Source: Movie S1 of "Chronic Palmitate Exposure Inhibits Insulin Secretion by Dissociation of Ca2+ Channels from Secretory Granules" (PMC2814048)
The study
The authors culture pancreatic islets with or without the fatty acid palmitate for 72 hr and test how this affects calcium entry and insulin granule exocytosis in β cells.

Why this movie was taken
It illustrates simultaneous imaging of submembrane calcium and granules during one 800 ms voltage-clamp depolarization to -10 mV (from -70 mV in the matching experiments). It shows a single living β cell, probably from a CD-1 mouse; the caption does not say whether it is a control or palmitate-treated cell. Total internal reflection (TIRF) microscopy lights only the part of the cell next to the coverslip. Left: Oregon Green 6F, a low-affinity calcium dye infused into the cell (brighter when calcium rises). Right: the same cell at the same time, with granules labelled by the cargo protein IAPP-mCherry. Stated rate 30 Hz and total 4 s, but the file has 85 frames (about 2.8 s at 30 Hz), so exact timing is unsure. The frame at which the depolarization starts is not given. No scale bar.

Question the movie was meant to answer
Do submembrane calcium and the labelled granules change around the depolarization, and if so where and when?

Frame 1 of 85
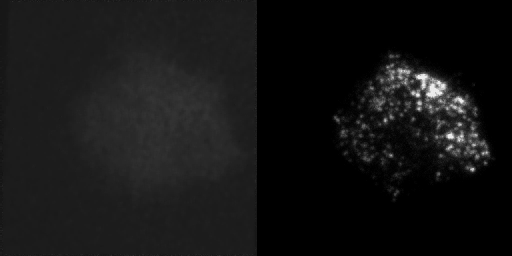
This β cell is at rest, with insulin granules already waiting beside its plasma membrane and little calcium there to trigger their release. In an intact islet, glucose metabolism closes KATP channels, the membrane depolarizes, and voltage-gated calcium channels, largely L-type in mouse β cells, open. Calcium then binds synaptotagmins on docked granules and SNARE proteins drive fusion. Here the patch pipette bypasses metabolism: the clamp will step the voltage directly, so the experiment probes only calcium entry and what the granules do with it. Other work shows that granules close to the channels see far higher calcium than the bulk cytosol, so where calcium rises matters as much as how much.

Oregon Green 6F is faint and nearly even across the footprint, with no local hotspot, as expected if the channels are closed, since this low-affinity dye barely responds to resting calcium. IAPP-mCherry marks many separate puncta, single granules or small groups within reach of the membrane. They crowd along one margin, with a dense cluster there, and thin out toward the middle and the opposite side. That unevenness may reflect granule supply or simply how closely the cell adheres to the glass. Whether any are primed for fusion cannot be told yet.

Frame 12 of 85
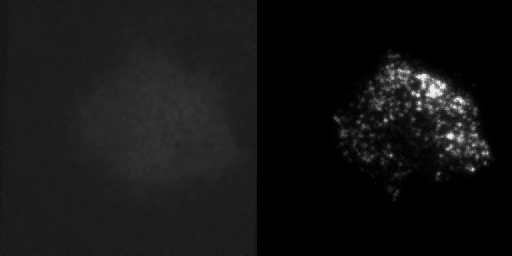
The β cell is still at rest: its calcium channels have probably not been opened yet, and its granules are holding their places at the membrane. Oregon Green 6F stays as faint and even as before over these roughly 0.4 s, without a local rise, although this low-affinity dye could miss a very small entry.

The IAPP-mCherry puncta, including the dense marginal cluster, keep their positions, with only slight flicker, a slow overall dimming that looks like bleaching, and no clear loss or arrival. Many may be docked: in a clonal β-cell line, the vast majority of granules visible by TIRF sat immobile at the membrane (PMC5451232). This short interval cannot prove it here, because insulin granules are large and move slowly in crowded cytoplasm, so even untethered ones might hardly shift. Nor does staying put show that they are primed. The stability does give a baseline: no fusion is seen without calcium entry, so an abrupt flare or loss of a punctum during a later calcium rise would be meaningful.

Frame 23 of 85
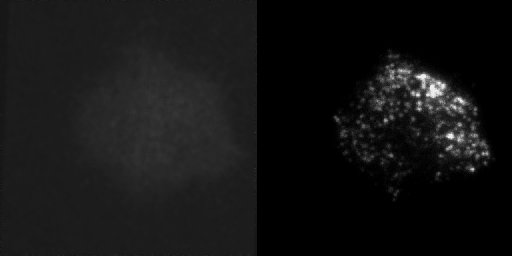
The β cell remains at rest about 0.7 s into the recording at the stated rate, with no detectable calcium entry and no granule fusion. Oregon Green 6F stays faint and even across the footprint, so the voltage-gated calcium channels are probably still closed.

One granule is probably approaching the membrane: at the tip where the granule-rich margin ends, a faint IAPP-mCherry punctum starts to build at about frame 18 and has roughly doubled by frame 23. It brightens smoothly and without a haze, as expected when a granule sinks deeper into the thin lit layer, and not as a fusion would. The other puncta, including those in the marginal cluster, keep their places and vary in brightness no more than between neighbouring frames.

So many granules near the membrane staying unfused fits fusion being held back until calcium arrives, although the frames cannot separate primed granules from ones that are merely nearby. The stable baseline makes any later sudden loss of a punctum easier to interpret.

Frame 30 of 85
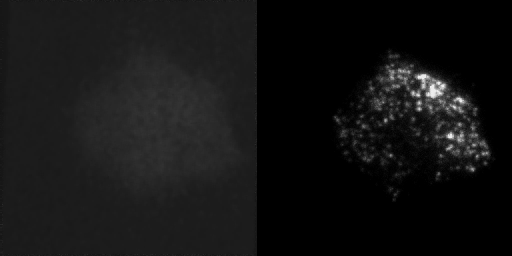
The β cell is still waiting about 1 s into the recording at the stated rate: its voltage-gated calcium channels are probably closed, and its granules show no release. Oregon Green 6F stays as faint and even as before, with no local rise along the granule-rich margin.

The punctum building at the tip of the granule-rich margin brightens further and stays sharp, now about three times its starting brightness. This probably reports a granule settling close to the membrane, where the TIRF excitation is stronger. Fusion is unlikely, because no spreading cloud of cargo follows and the punctum is not lost. Its approach took about 0.4 s and began without detectable calcium entry, so granule arrival at the membrane does not need the depolarization. Nearly all other IAPP-mCherry puncta, including the marginal cluster and lateral group, keep their places.

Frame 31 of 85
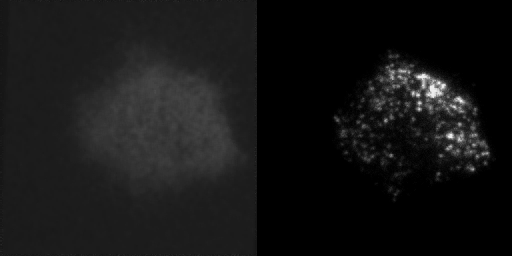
Calcium is now entering the β cell: voltage-gated channels have very probably opened as the clamp stepped toward -10 mV, which places the start of the depolarization at about frame 30-31. Oregon Green 6F brightens across the whole footprint within one frame, about 33 ms at the stated rate. The IAPP-mCherry signal does not brighten with it, which argues against a shift in focus or cell height.

The rise is broad but not even. It is largest around the tip, along the granule-rich margin and at the lateral group, also strong in proportion at the opposite margin, and only about half as large in the granule-poor middle and toward the lower tip. Channels may therefore be denser where granules gather, as clustering of channels with docked granules in other β cells would predict (PMC5451232). A thinner cell edge, with less cytosol to fill, could also load faster, and diffusion during one frame blurs any microdomain at single channels.

The granules, including the marginal cluster, hold their places with no clear loss, so calcium rises before any visible cargo release.

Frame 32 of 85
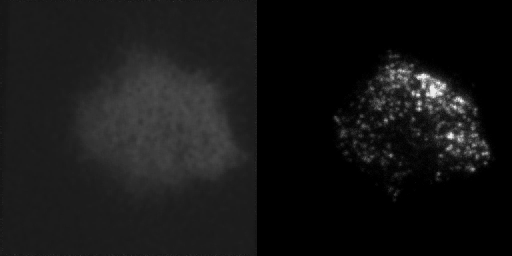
Calcium keeps building up beneath the β cell's membrane, as expected if the clamp is still holding its channels open and entry outpaces buffering and pumping. Oregon Green 6F gains another third of its first step, and the pattern of the previous frame persists: the tip, the lateral group and the opposite margin stay ahead, while the granule-poor middle catches up, probably as calcium and dye diffuse inward from where entry is densest or the cytosol thinnest. The repeat of the same pattern makes noise an unlikely cause.

Small dark spots now stand out in the dye signal. They are probably organelles, perhaps including granules, that exclude the cytosolic dye and become visible as the surrounding cytosol brightens.

Most IAPP-mCherry puncta, including the marginal cluster, keep their places. A weak brightening near the tip slightly exceeds the earlier flicker. It could be a first, poorly resolved release in a zone where calcium rose early, but it is too small to count as a fusion.

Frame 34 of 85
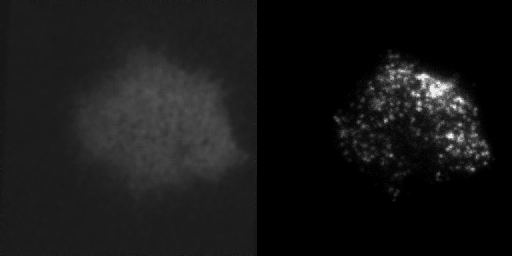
The β cell has probably released its first clear burst of cargo, about three frames (roughly 0.1 s at the stated rate) after calcium began to rise. Between frames 33 and 34, IAPP-mCherry brightens abruptly in the outer part of the marginal cluster, more than doubling there, and spreads as a haze past the cell edge. This fits a granule fusing and its cargo escaping into the cleft beneath the cell, where the excitation is strongest. mCherry is fairly insensitive to pH, so loss of granule acidity would add little. A granule moving closer to the glass could also brighten, but would not easily explain the haze; the cloud's dispersal would settle it.

Toward the opposite margin, where calcium rose early, a small punctum halves at frame 33 and faint haze gathers nearby by frame 34, perhaps a weaker release. Most other puncta hold their places. Oregon Green 6F is still climbing more slowly and is evening out, although the middle still lags. Calcium is thus raised under many granules that do not fuse, so priming or channel proximity too fine to resolve probably selects those that do.

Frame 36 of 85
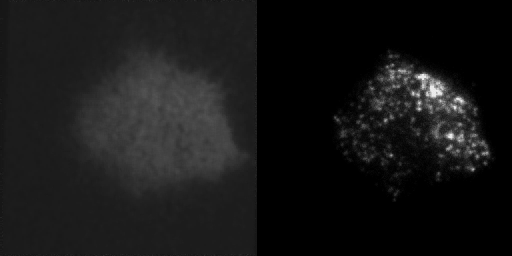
The β cell's first clear release event is now ending and others have begun, while calcium stays high. The IAPP-mCherry haze at the outer part of the marginal cluster halves by frame 35 and is gone by frame 36, and a bright punctum inside it loses more than half its brightness at frame 35, making it the likely source. Flare, dispersal and punctum loss within about 70 ms strongly support fusion with fast cargo escape. In human β cells, granule cargo likewise usually vanishes within 100 ms when the pore widens fully (PMC6557626).

Between the tip and the opposite margin, a one-frame flare at frame 35 coincides with the loss of a dim punctum, probably a second fusion well away from the cluster. Beside the lateral group, on its inner side, a faint haze at frame 35 becomes a diffuse patch at frame 36. It lies against a curved IAPP-mCherry structure already present at rest, which probably gives it its arc shape. This is probably cargo spreading from another granule. Oregon Green 6F remains broadly raised, with the middle still slightly behind and no hotspot matching these sites.

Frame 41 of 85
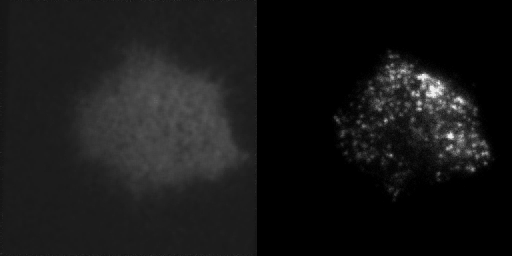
The β cell is now releasing cargo at many sites while calcium stays high, about 0.3 s after the rise began. The IAPP-mCherry patch beside the lateral group spreads, and by frame 41 it has lost about half of its added brightness, which supports fusion there with cargo lingering in the cleft. Haze also flares in the lateral group itself at frames 37-38, probably from further granules. At frames 40-41 brief clouds appear toward the cell's middle, near the lower tip, near the tip of the granule-rich margin and toward the opposite margin. Most last one or two frames, and near the granule-rich tip a punctum weakens at the same time. Some of these are weak, but nothing like them occurred before calcium rose.

Oregon Green 6F has reached its plateau and its regional differences have mostly gone, as expected partway through an 800 ms step with calcium mixing sideways. Staggered events under nearly steady calcium suggest that granules differ in readiness or distance from channels. Most puncta persist; about one in twenty of the clearly resolved ones has gone. The diffuse signal between puncta is rising in the cell's middle, as expected if released cargo spreads under the cell.

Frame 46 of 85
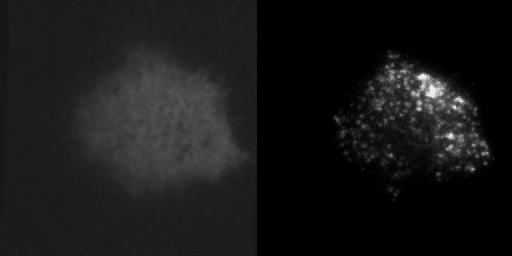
The β cell is still releasing cargo about 0.5 s after calcium entry began, and the marginal cluster has probably fired again. IAPP-mCherry there brightens abruptly at frame 43, filling the gap between neighbouring puncta, then shrinks back within about two frames, and a bright punctum at that spot loses about 40% of its contrast by frame 45. A second, inner site of the cluster flares at frame 46, as its own punctum drops by more than half at frame 47. These flare-and-loss pairs again favour fusion with fast cargo escape.

Release is not confined to the cluster. A small flare appears at the outer side of the lateral group at frame 43, and between the tip and the opposite margin a flare at frame 45 coincides with the complete loss of a punctum. The clouds near the lower tip have gone, while haze in the lateral group and the cell's middle lingers, as expected for cargo held in a tight cleft.

Oregon Green 6F stays on its plateau, consistent with the step still running. Repeated release at the margin suggests that several ready granules sit there, but a high granule density alone could also explain it.

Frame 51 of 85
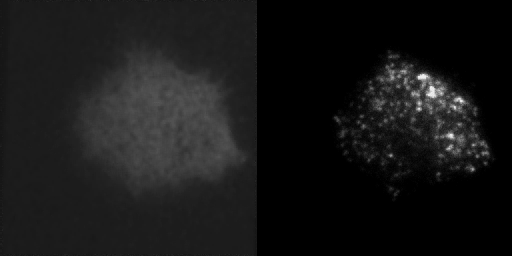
The β cell has slowed its release: no strong new flare appears over these roughly 0.17 s, although calcium stays high. The only hint is a weak, one-frame IAPP-mCherry brightening in the lateral group at frame 50. Haze in the marginal cluster gradually recedes and its bright core shrinks, as escaped or slowly escaping cargo should. Diffuse signal persists toward the cell's middle at nearly twice its resting level, probably cargo still spread in the cleft. More puncta have faded or gone than before, some of them gradually and without a flare, so slow emptying or retreat from the membrane may also contribute.

Oregon Green 6F remains on its plateau about 0.67 s after the rise began, so the step is probably still running. A small pool of readily releasable granules may have emptied. Alternatively, calcium channels may have partly inactivated, lowering calcium at release sites without an obvious fall in this dye; in a clonal β-cell line, inactivation explained declining exocytosis better than pool depletion (PMC4126658). With so few events, chance is also possible. Most puncta remain, so the cell has not run out of nearby granules.

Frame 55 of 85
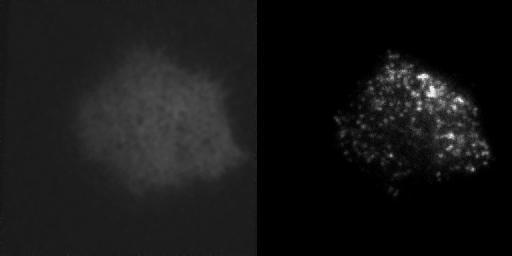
Calcium entry into the β cell has probably just stopped, as the clamp returned to its negative holding voltage and the channels closed. Oregon Green 6F holds its plateau through frame 53, dips at frame 54 and has lost about a fifth of its rise by frame 55. The fall comes about 23-24 frames after the rise began, close to 800 ms at 30 Hz, so the timing supports both the stated rate and the end of the step. The tip and the opposite margin, which filled early, dim first, while the middle and lower tip lag. Such zones may hold more channels and lose their calcium source abruptly, or may simply be thinner and exchange calcium faster.

Release has resumed after the lull. At frame 54, as calcium begins to fall, IAPP-mCherry flares for one frame on the granule-rich margin between the marginal cluster and the lateral group, probably another fusion. Elsewhere haze near the lateral group thins, as escaping cargo should, while most puncta and the cluster's bright core remain. Because the lull began before this calcium drop, the end of entry cannot have caused it.

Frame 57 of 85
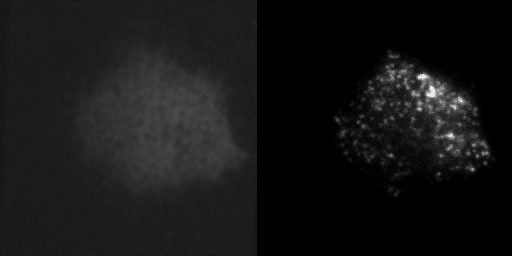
The β cell has probably fused another granule just after calcium entry ended. At frame 56, IAPP-mCherry flares along the granule-rich margin, at almost the same place as the flare two frames before, and a faint haze reaches past the cell edge. By frame 57 most of it is gone. Such a brief flare fits rapid cargo escape. A weaker punctum there fades out over frames 54-56 and is a plausible source; its bright neighbour dims only partly. Two flares so close together could be two neighbouring granules, or one granule whose pore reopened.

Oregon Green 6F is about 40% of the way back to rest by frame 57, supporting channel closure around frames 54-55, and the zone by the opposite margin is furthest ahead. Submembrane calcium is still above rest, so residual calcium could have triggered this fusion, or the granule may have been committed before the channels closed. The lull was therefore not complete exhaustion of release-ready granules. Elsewhere, most puncta persist, including the marginal cluster's bright core.

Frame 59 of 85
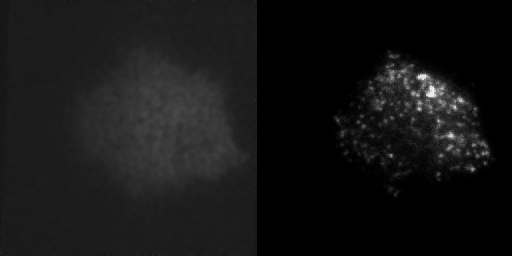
The β cell fuses probably one more granule while it clears the calcium that entered during the step. At frame 58, about 0.13 s after calcium began to fall, IAPP-mCherry flares between the tip and the opposite margin, well inside the edge, and a punctum beside it disappears completely by frame 59. A flare followed at once by loss of its punctum is among the clearest fusion signatures in this cell. Calcium is then still about half of the way above rest, so residual calcium may support it, although delayed pore opening after an earlier trigger is also possible.

Oregon Green 6F dims further across the whole footprint through frames 58 and 59, confirming that entry ended around frames 54-55. The decline is slower than the one-frame rise. Open channels load the thin submembrane layer quickly, whereas recovery depends on diffusion inward, release from buffers, and removal by membrane pumps, exchangers, the ER and probably mitochondria. This low-affinity dye releases calcium fast, so it probably does not set the pace. Haze left along the granule-rich margin after the frame-56 event thins by frame 59, consistent with cargo leaving the cleft.

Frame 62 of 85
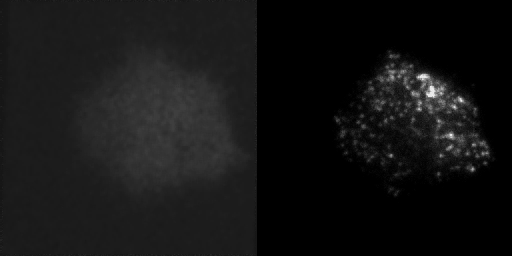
The β cell is still clearing calcium about 0.25 s after its channels probably closed, and its granules show no new fusion. Oregon Green 6F has lost about 70% of its rise by frame 62. The opposite margin and the tip are closest to rest, while the middle, lower tip and marginal cluster still trail slightly. Diffusion inward and removal throughout the cell are now evening out these differences. The dark spots in the dye signal also lose contrast, which fits organelles excluding a cytosolic dye that is now dimmer around them.

No IAPP-mCherry site flares. The marginal cluster's core holds its brightness, with changes no larger than flicker, while diffuse haze in the lateral group and along the margin keeps fading as earlier cargo disperses. The pause fits falling calcium, but a gap this short could also be chance. Most puncta hold their places, so most of the nearby granules remain unreleased.

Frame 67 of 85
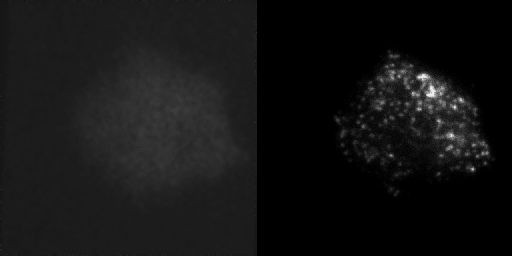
The β cell probably releases from one more granule, about 0.4 s after its channels closed and with calcium almost back to rest. At frame 66, IAPP-mCherry flares at the outer, upper part of the lateral group, nearly doubling for one frame and fading over the next one to two, as a punctum there, already dimming for some time, loses most of what remained. This matches the earlier flare-and-loss events and so is probably a fusion. Only about 15-20% of the calcium rise remains in the dye signal. Small residual calcium, a pore that opened late on an already triggered granule, or rare calcium-independent fusion could explain it, and one event cannot decide.

Oregon Green 6F dims further and its regional differences are gone by frame 67. The slowing decline is what buffers would produce as they gradually give calcium back while pumps and exchangers remove it, although near rest this low-affinity dye cannot show whether recovery is complete. The marginal cluster and most other puncta hold their places, so release has mostly, not entirely, subsided.

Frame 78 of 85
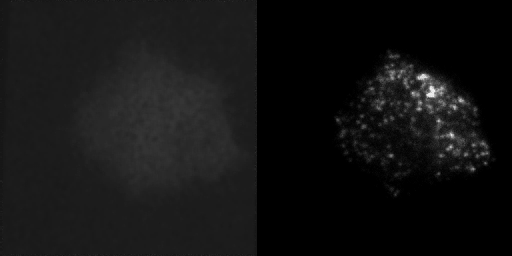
The β cell has nearly returned to its resting state, with no clear new fusion about 0.8 s after its calcium channels probably closed. Oregon Green 6F is within about 6% of the rise from rest, so most of the added calcium has probably been buffered, extruded or taken into stores, though this dye could miss a small remainder.

The punctum that flared last in the lateral group is gone, and diffuse IAPP-mCherry around it weakens gradually without a flare, as leftover cargo leaving the cleft would, with some bleaching. Two puncta in and beside the lateral group are instead much brighter than before the depolarization, having built up slowly. They are probably granules that have moved closer to the membrane near sites of recent release. Curved streaks toward the cell's middle persist. Faint curved structures lay in this area before calcium rose, so these may be elongated carriers or folds of membrane, with or without trapped cargo. The marginal cluster and most other puncta remain. The quiet fits release depending on calcium entry, but does not exclude exhaustion of the ready granules.

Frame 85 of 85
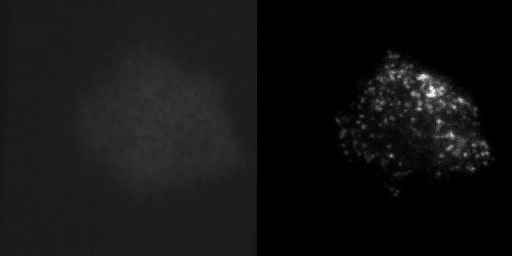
The β cell ends the recording close to rest, with no further fusion in these last frames, about 1 s after its calcium channels probably closed. Oregon Green 6F is faint and nearly even across the footprint, so recovery has slowed to a pace this low-affinity dye can barely follow. Most IAPP-mCherry puncta, including the marginal cluster, hold their places. A punctum within the lateral group is still gaining brightness, probably a granule settling near the membrane.

Over the whole movie, about one in five of the clearly resolved puncta present before the step disappears by the end, whereas none was lost during the first second. Some may have drifted out of the lit layer, but many losses follow brief flares. At least 15 flares occur from about 0.1 s after calcium entry to about 0.4 s after it ends, around the granule-rich margin and lateral group and also toward the tip, the middle and the opposite margin. Calcium rises first in parts of the periphery that include the tip and lateral group, and lags in the granule-poor middle. Calcium entry therefore seems to permit release, while priming or channel proximity probably selects the granules. One cell and one step cannot show how palmitate alters this.

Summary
In a β cell, depolarization opens voltage-gated calcium channels, and the calcium that enters lets SNARE proteins fuse ready insulin granules with the plasma membrane. Here the clamp replaced glucose metabolism as the trigger. For about 1 s at the stated rate, Oregon Green 6F stayed faint and the IAPP-mCherry puncta held their places, apart from one granule slowly approaching the membrane. At frame 31 (about 1.0 s) calcium rose beneath the whole footprint, first at the tip, the lateral group and the opposite margin and last in the granule-poor middle. It stayed high until frames 54-55 (about 1.8 s), an interval that matches an 800 ms step at 30 Hz.

The first clear fusion came at frame 34, about 0.1 s after calcium rose, as a brief cargo flare at the marginal cluster. Further probable events followed at many sites, most densely in frames 34-46. After a lull, flares returned at frames 54, 56, 58 and 66, as calcium fell back with a time constant of about 0.2 s. By frame 85 (about 2.8 s) calcium was near rest.

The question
Yes, both change. Submembrane calcium rises across the footprint at frames 31-32, reaches a plateau by about frame 41, holds to frame 53 and then declines; zones that fill first also empty first. Granules release cargo in at least 15 brief flares, none of them before calcium rises. Several end with loss of a punctum, the probable source granule (clearest at frames 34-35, 45 and 58-59). About one in five resolved puncta (27 of 120) is gone by the end, against none over the first second, although some may have left the lit layer. Release is strongest at the granule-rich margin and lateral group but also occurs toward the tip, the middle, the lower tip and the opposite margin. The timing fits calcium-triggered release, but one step without a calcium-free control cannot prove it. Channel positions and any palmitate effect remain unresolved.

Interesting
1. Calcium rises unevenly in the first frame, about twice as far toward its plateau at the tip, lateral group and opposite margin as in the middle. Channel clustering near granules is possible; in other β-cell work channels cluster at docked granules, and culture in fatty acids disrupts this (PMC5451232). Thinner cytosol at the edge could give the same pattern. I am confident of the unevenness, not its cause. Labelled channels, faster imaging and a map of cell thickness would separate these, and matched cells cultured in palmitate would test the fatty acid effect.

2. Release nearly pauses while calcium stays high (about frames 47-53), then granules probably fuse at frames 54-66, during and after channel closure. Partial depletion, channel inactivation (favoured in a clonal line, PMC4126658) or chance could explain the lull, and residual calcium the late events. Confidence is moderate for the events and low for the cause. Varying step length and adding slow and fast calcium chelators, alongside capacitance recording, would test this.

3. Diffuse IAPP-mCherry in the cell's middle nearly doubles during release and clears only partly by frame 85, while curved streaks persist where faint curved structures already lay. The haze is probably cargo held in the cleft; the streaks may be elongated carriers or membrane folds. I am fairly sure of the haze, unsure of the streaks. An extracellular dye would reveal clefts, and a membrane-impermeant quencher would show which signal lies outside the cell.

